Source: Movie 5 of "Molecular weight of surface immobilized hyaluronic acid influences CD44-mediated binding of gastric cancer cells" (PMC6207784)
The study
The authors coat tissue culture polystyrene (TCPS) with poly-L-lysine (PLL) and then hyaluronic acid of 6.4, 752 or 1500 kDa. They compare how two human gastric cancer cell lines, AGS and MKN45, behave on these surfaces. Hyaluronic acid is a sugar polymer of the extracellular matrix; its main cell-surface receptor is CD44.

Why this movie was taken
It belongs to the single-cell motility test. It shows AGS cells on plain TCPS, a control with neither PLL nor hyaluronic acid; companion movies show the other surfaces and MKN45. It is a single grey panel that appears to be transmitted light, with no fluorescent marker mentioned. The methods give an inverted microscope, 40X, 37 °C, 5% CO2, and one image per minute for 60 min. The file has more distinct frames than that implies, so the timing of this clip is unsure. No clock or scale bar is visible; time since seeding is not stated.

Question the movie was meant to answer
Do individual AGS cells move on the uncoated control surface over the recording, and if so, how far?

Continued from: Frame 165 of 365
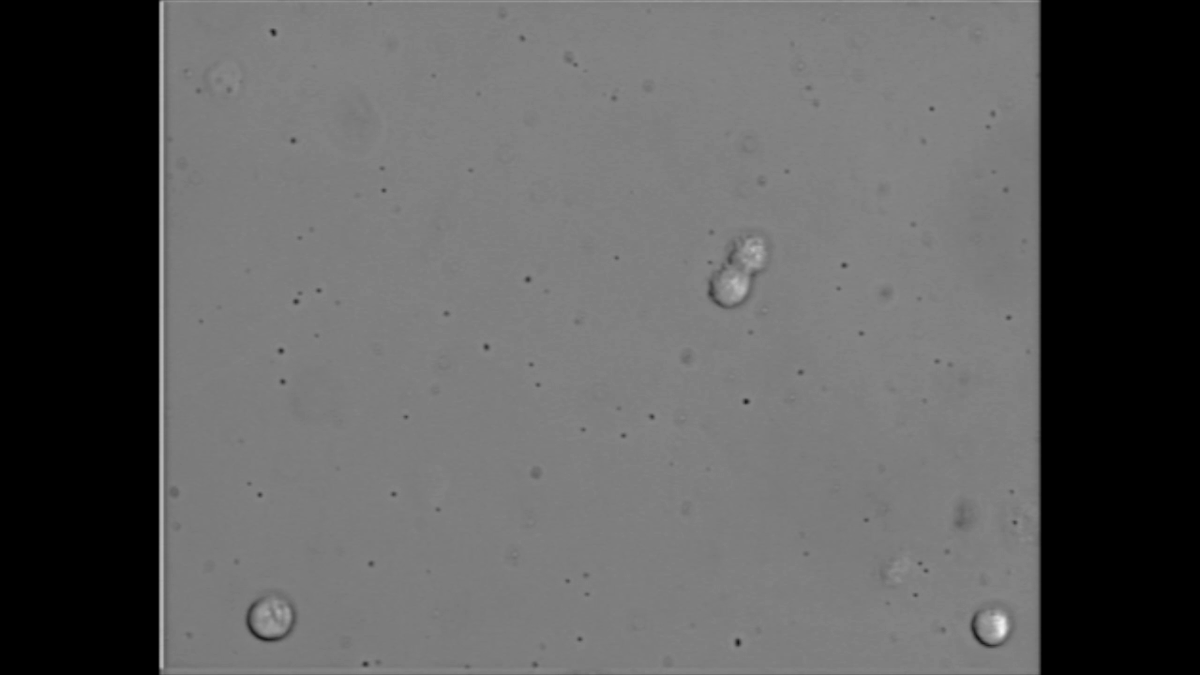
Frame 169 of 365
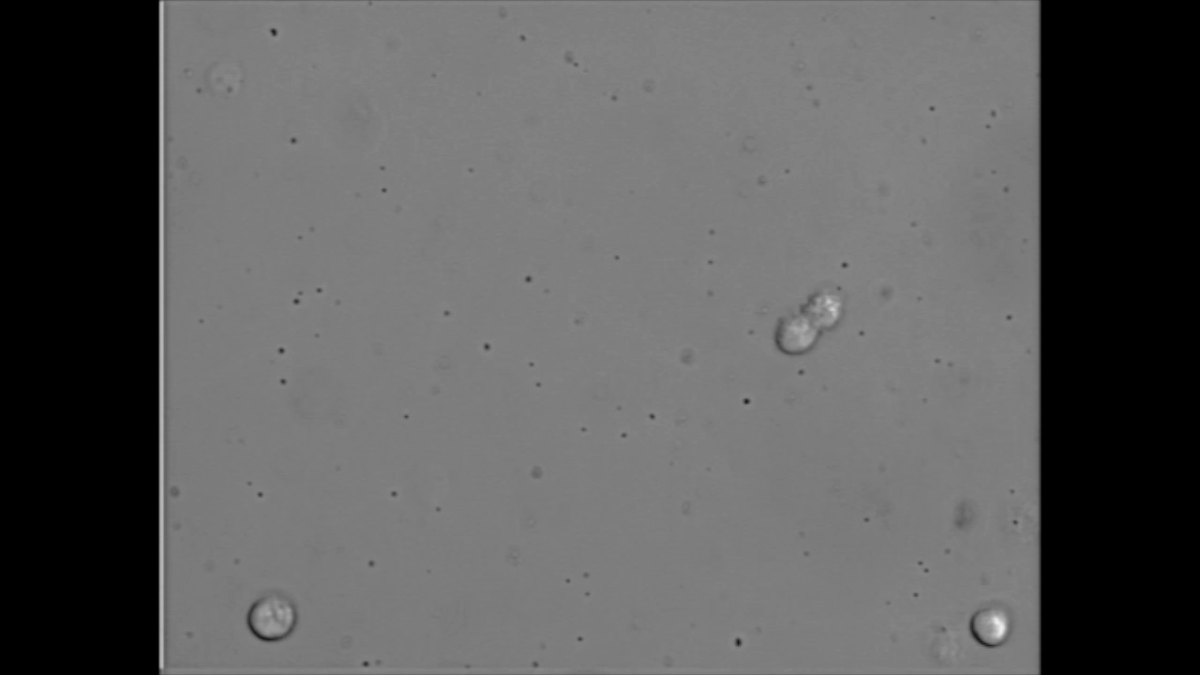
Flow carries the joined AGS pair about two more cell diameters, and their bond still holds while their grip on the plastic does not. The near-constant advance, again probably within about a minute, shows no catch on the surface. The doublet turns by roughly twenty degrees, leaving it slightly off broadside to the drift. Uneven drag on the two partners could swing it like this, with no need for active steering. The cleft between the cells stays distinct, so they neither separate nor visibly broaden their contact, and the granular partner shows no large new blebs.

The faint object now moves only about as far as the pair, on a steeper path toward the lower-right cell. Its earlier twofold speed therefore gives less secure support for faster flow higher up; it may have sunk, or local currents may vary.

The two resident cells shift by only a few hundredths of a diameter and remain round, without lamellae, so crawling is still absent.

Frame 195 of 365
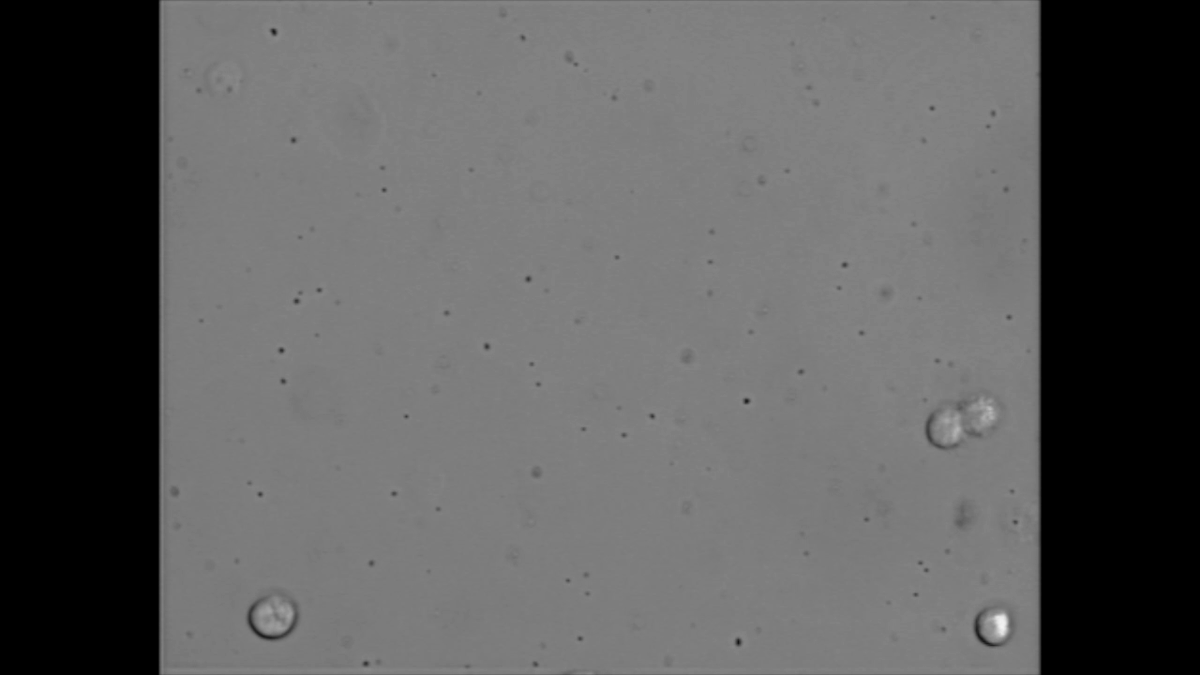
The joined AGS pair is losing speed, so either the flow is dying down or the doublet is beginning to drag on the plastic. It moves about four cell diameters in all, but successive steps shrink from roughly 1.7 to 1.3, 0.9 and 0.3 diameters, each step probably lasting a minute. An earlier slowing like this proved to be only a lull, and the faint floating object that could have tested the flow leaves after the first step.

The pair also turns by about twenty degrees, mostly during the slow steps, and in the last one the granular partner moves farther than the smooth one. Weak bonds under the smooth cell could make it a pivot, though uneven drag could do the same. The cell-cell bond holds, with a distinct cleft and no visible spreading of the contact.

The right-hand resident shifts less than a tenth of a diameter and the left one hardly at all. Neither forms a lamella. A curved edge at the lower border may be another cell entering.

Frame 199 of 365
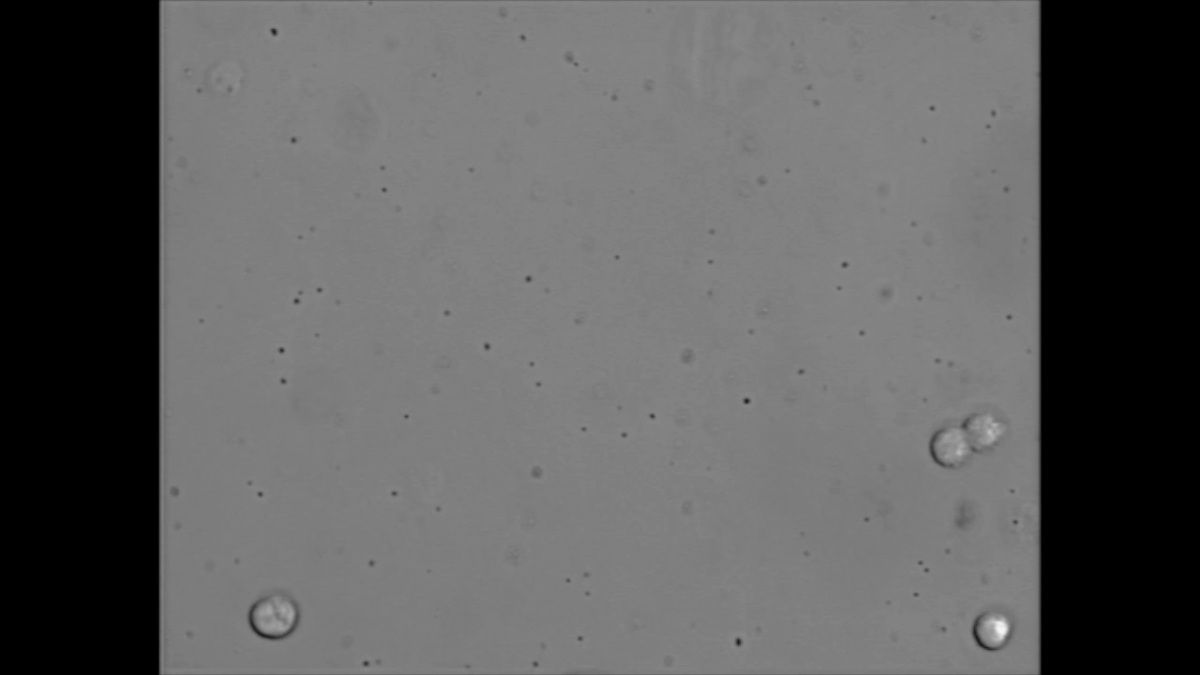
Flow still moves the joined AGS pair, but along a new course: its path bends by about forty degrees, from oblique to nearly straight toward the lower border. A cell crawling on firm contacts would need to repolarise to turn, whereas a shifting current could carry both partners round at once, so the recent slowing may belong to a change in the current and not to attachment. The doublet advances a little under half a cell diameter, slightly more than in the preceding step but far less than at its fastest. If each image is held for six frames, this is again about one minute. The partners travel almost equally far and turn together by only a few degrees. That weakens my suggestion that the smooth cell was a pivot, although a weak contact could have formed and broken. Their cleft stays distinct, and neither cell shows a lamella.

The lower-right resident shifts about a tenth of its diameter, roughly the way the pair moves, as a tethered cell might yield to the same current. The lower-left cell stays in place.

The curved edge at the lower border has almost vanished, so it was probably not a cell entering, as I suggested. A broad, blurred streaked patch near the upper border may be material floating well above the plastic, but its identity is unclear.

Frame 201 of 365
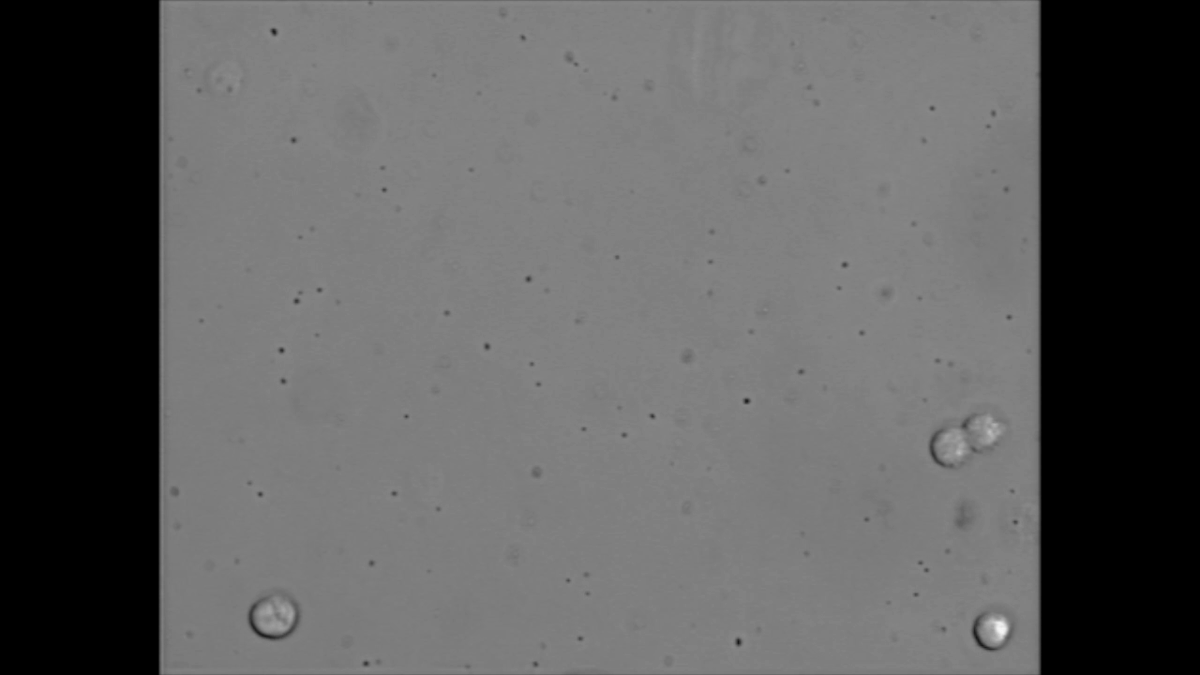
The AGS cells show no visible change over this interval. The joined pair keeps its position, orientation and cleft, and both round residents stay exactly where they were, without lamellae.

This stillness should not be read as the pair finally gripping the plastic. If each image is held for six frames, frames 199 to 201 all repeat one image, so little or no real time may have passed for the cells. The pair's slowing therefore remains unexplained: either the flow is fading or weak contacts beneath the doublet are adding drag. The next real step will help only if something else drifting shows whether the medium is still moving. For the same reason, the blurred patch near the upper border staying put does not tell us whether it is floating material.

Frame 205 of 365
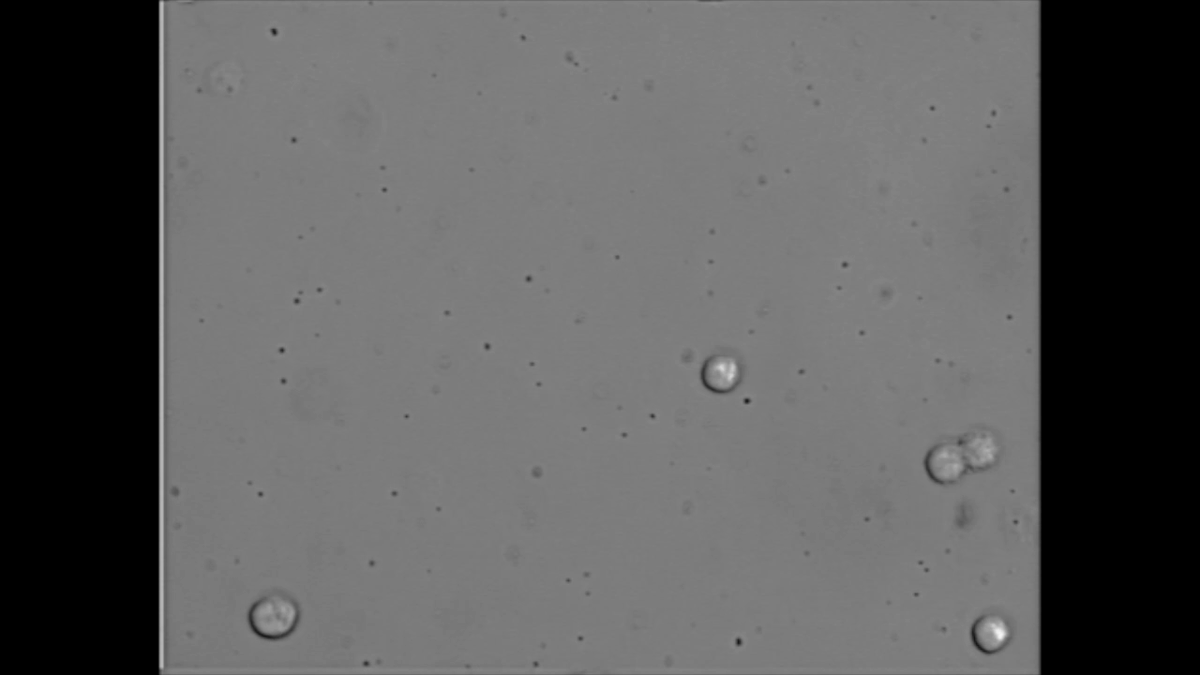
A round AGS cell that was absent from mid-field in the last image is now there in sharp focus, so suspended cells are still reaching the plastic. It lies six or seven diameters from the nearest border and arrives within what is probably one image step of about a minute, far too fast for crawling. It either sank into focus, was swept in, or both. The blurred patch near the upper border has vanished from almost directly up the present drift; it may have been this cell higher in the medium, although its identity is unproven.

The joined pair moves again by a little under half a diameter, turning only a few degrees with its cleft intact, so it has not anchored. Both it and the lower-right resident, which shifts about a tenth of a diameter, move the same way, which favours weak residual flow, though drag from contacts beneath the pair remains possible. The lower-left cell stays put, and no cell shows a lamella.

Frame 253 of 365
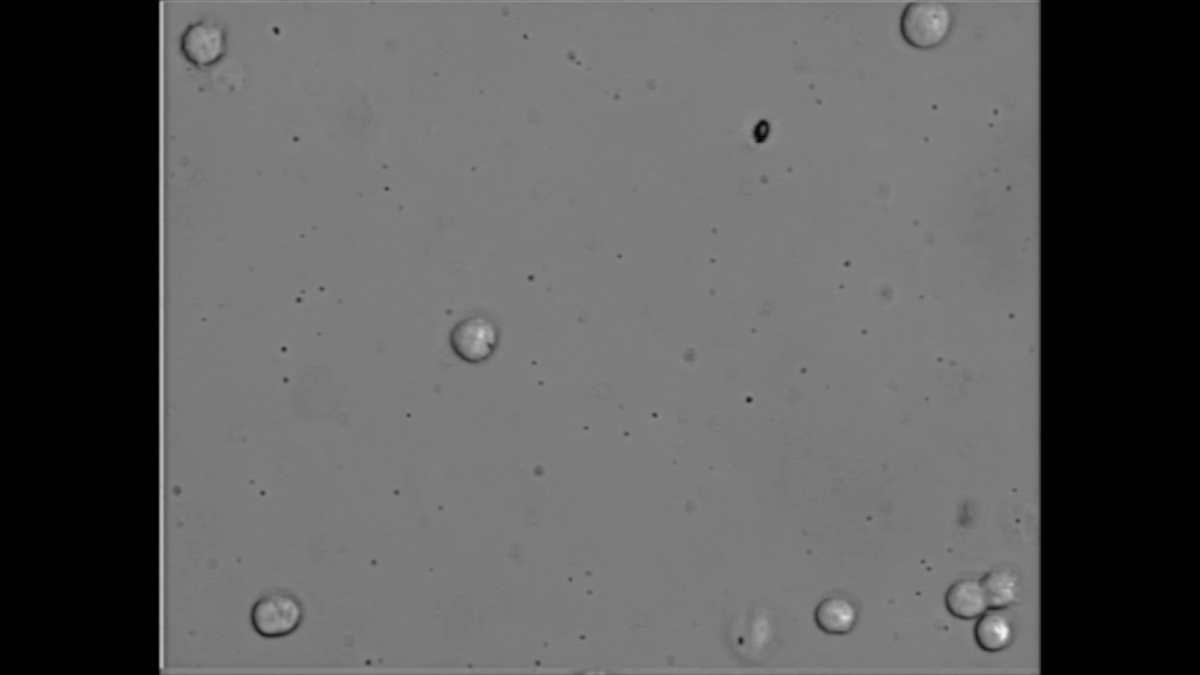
Drifting AGS cells now change course together, which a shared current explains better than independent crawling. The joined pair, the mid-field cell, a newcomer and a small dark particle, probably debris, first head nearly straight toward the lower border, then veer together toward the right; those still free swing back.

The pair covers about three diameters and is then held up against the lower-right resident while a free cell nearby travels nearly three diameters, so this time a lull cannot explain the stop. If images are held for six frames, the whole interval is about eight minutes. The resident may simply block the pair, or weak cell-cell or plastic bonds may hold it. The resident rocks by about a quarter of its diameter and back before the pair arrives, then hardly shifts, so its tether bears any added load.

The mid-field cell nearly stalls for about three minutes while the pair and the newcomer keep moving, then is swept off, suggesting a brief, reversible catch. Another newcomer hovers at the upper left, even drifting back slightly, perhaps loosely tethered. Another blurred patch precedes a sharp cell, strengthening the sinking-cell idea.

The lower-left resident changes from nearly round to slightly oval, becoming about a tenth longer than wide before any neighbour reaches it. Slight flattening or an early division shape are possible. No lamella appears.

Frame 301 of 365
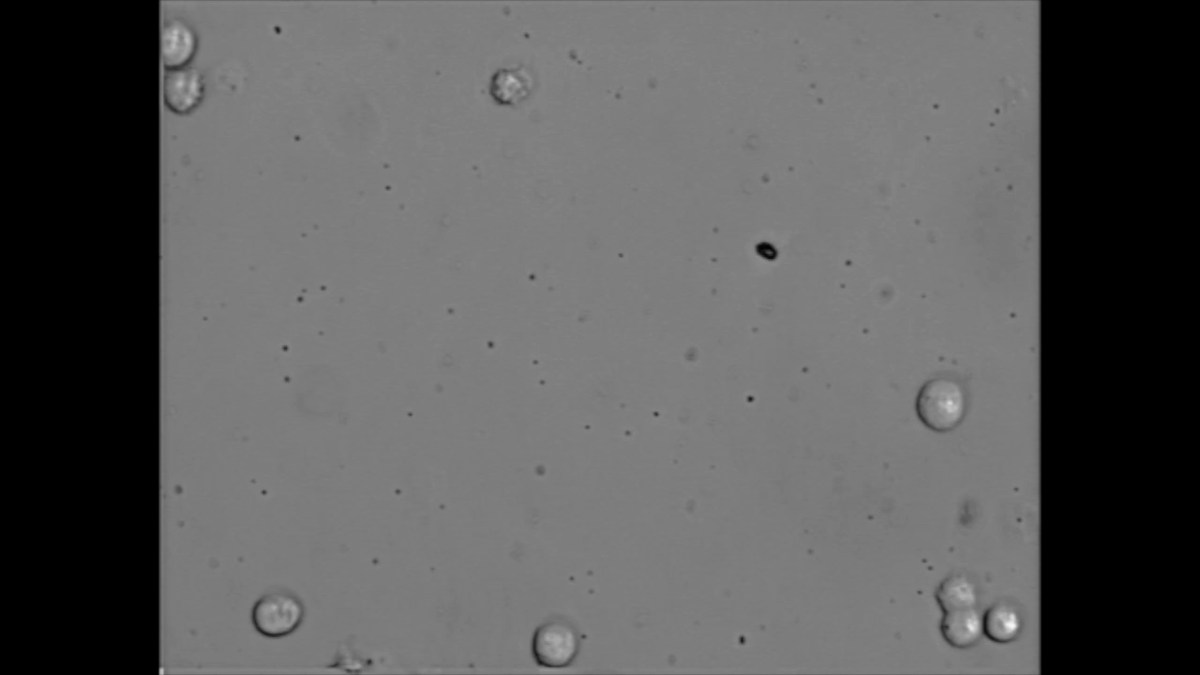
The joined AGS pair is held for most of this interval, but first it pivots: it swings by about fifty degrees in one step and some seventy in all, its smooth partner slips beside the resident, and the resident shifts more than a third of a diameter. The trio then holds for most of the interval, about eight minutes if images are held for six frames, while a large free cell upstream of it covers about eight diameters. Contacts with the plastic, the resident or both probably resist the flow.

The lower-left resident withstands more. Several cells, some in contact and one heavily lobed, slide around it and leave, yet it barely moves and keeps its oval outline, so its grip outlasts encounters that form no lasting cell-cell bond.

The dark particle, drifting at first, also stops and only turns, while free cells keep moving. If it is debris, nonspecific sticking can cause arrest, which weakens my attribution of cell stalls to integrins. The upper-left cell creeps roughly a diameter without a visible lamella, so this is probably slow drift, and a second cell arrives and comes to rest against it or close by.

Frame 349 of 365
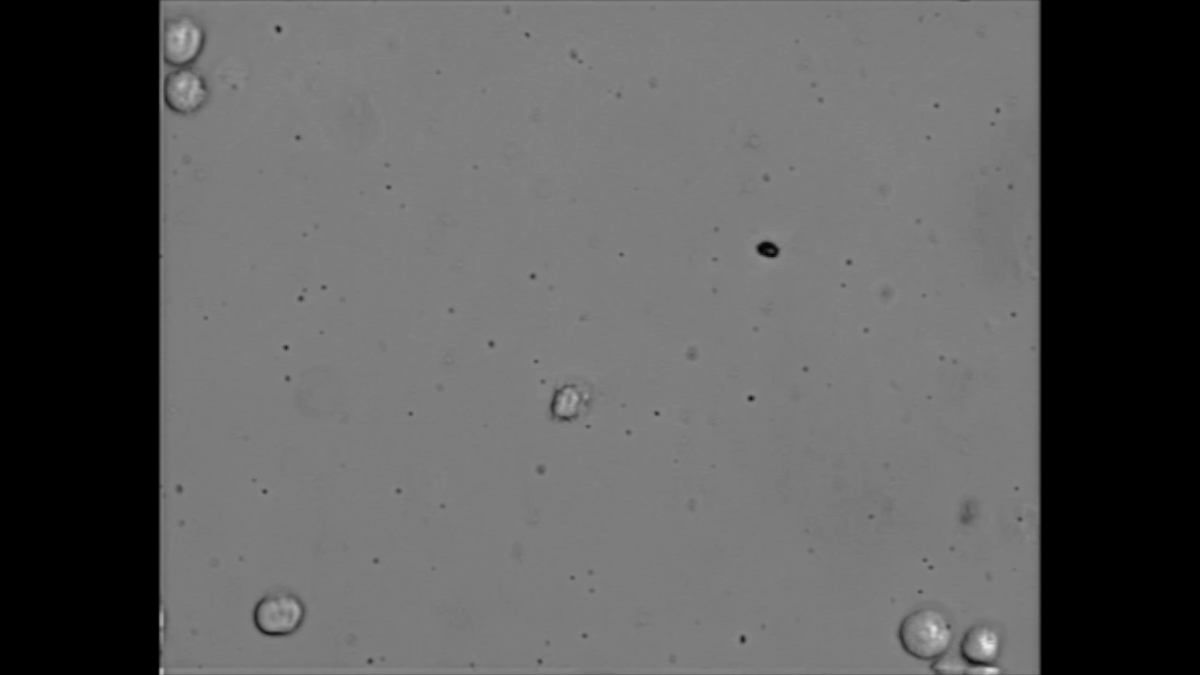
The right-hand AGS group finally gives way, so its hold on the plastic was only temporary. The pair starts to swing before the large free cell visibly reaches it, then edges downstream beside the resident. The large cell slows on arrival, although the lobed cell in mid-field keeps a near-steady drift of about eight diameters in roughly eight minutes (if images are held for six frames). Crowding or weak contact probably slows it, not a lull.

In the last couple of minutes, the pair slides almost out of the field and the resident shifts by nearly a diameter, its largest move since arriving there. Added drag from its neighbours may have broken its few bonds, or pulled it along through cell-cell contacts. Its rounded shape without a lamella argues against crawling.

The lower-left resident still holds, while the upper-left cells jostle only within a fraction of a diameter. Neither spreads, so attachment still has not become migration.

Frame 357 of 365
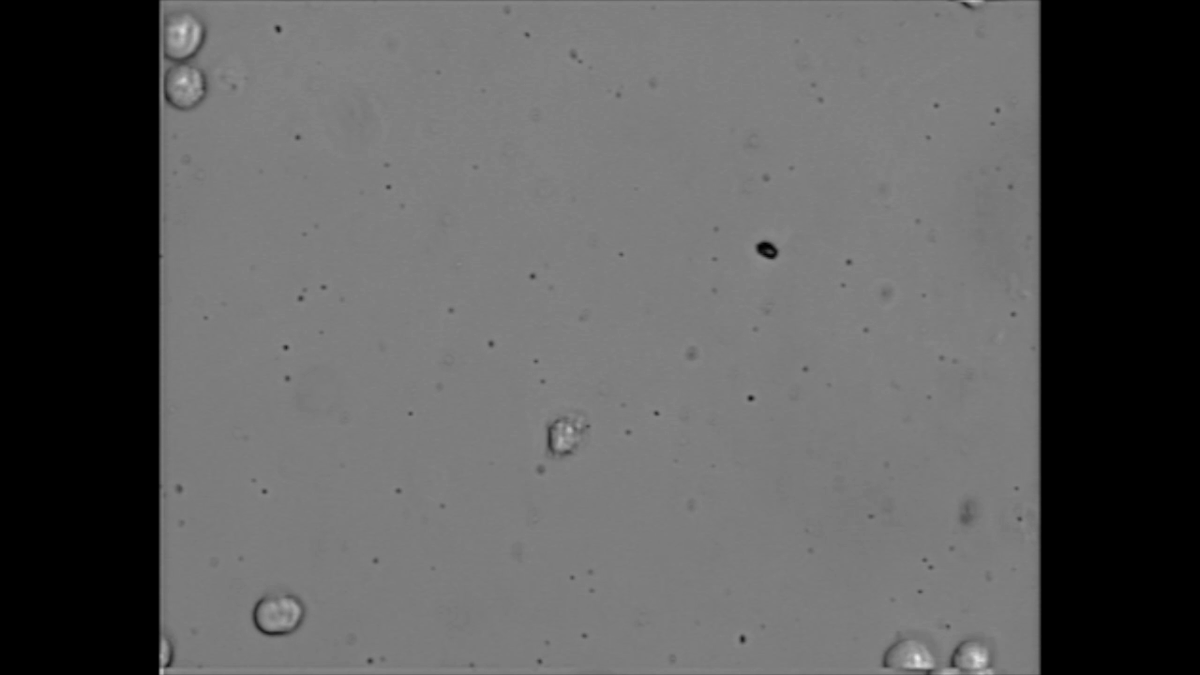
Flow still carries the less firmly held AGS cells, and the right-hand resident has not regained its grip. In what is probably one step of about a minute, the lobed mid-field cell moves nearly one diameter, while the large cell moves about half a diameter and the resident about a third, all in the same general direction. Their smaller shifts fit weak contacts or crowding adding drag to passive transport. The lobed cell also changes its outline, through rolling, bleb remodelling or both.

The two upper-left cells shift together by about a tenth of a diameter against this drift, as loosely tethered cells rocking in a local current might, without protrusions. The dark particle stays stuck apart from a slight turn.

The lower-left resident remains fixed and keeps its oval outline. Slight flattening or an early division shape are possible, but neither can be established here. It shows no lamella, so crawling is still absent. A new cell edge at the upper border, and one showing more fully at the left border, suggest that unattached cells continue to arrive.

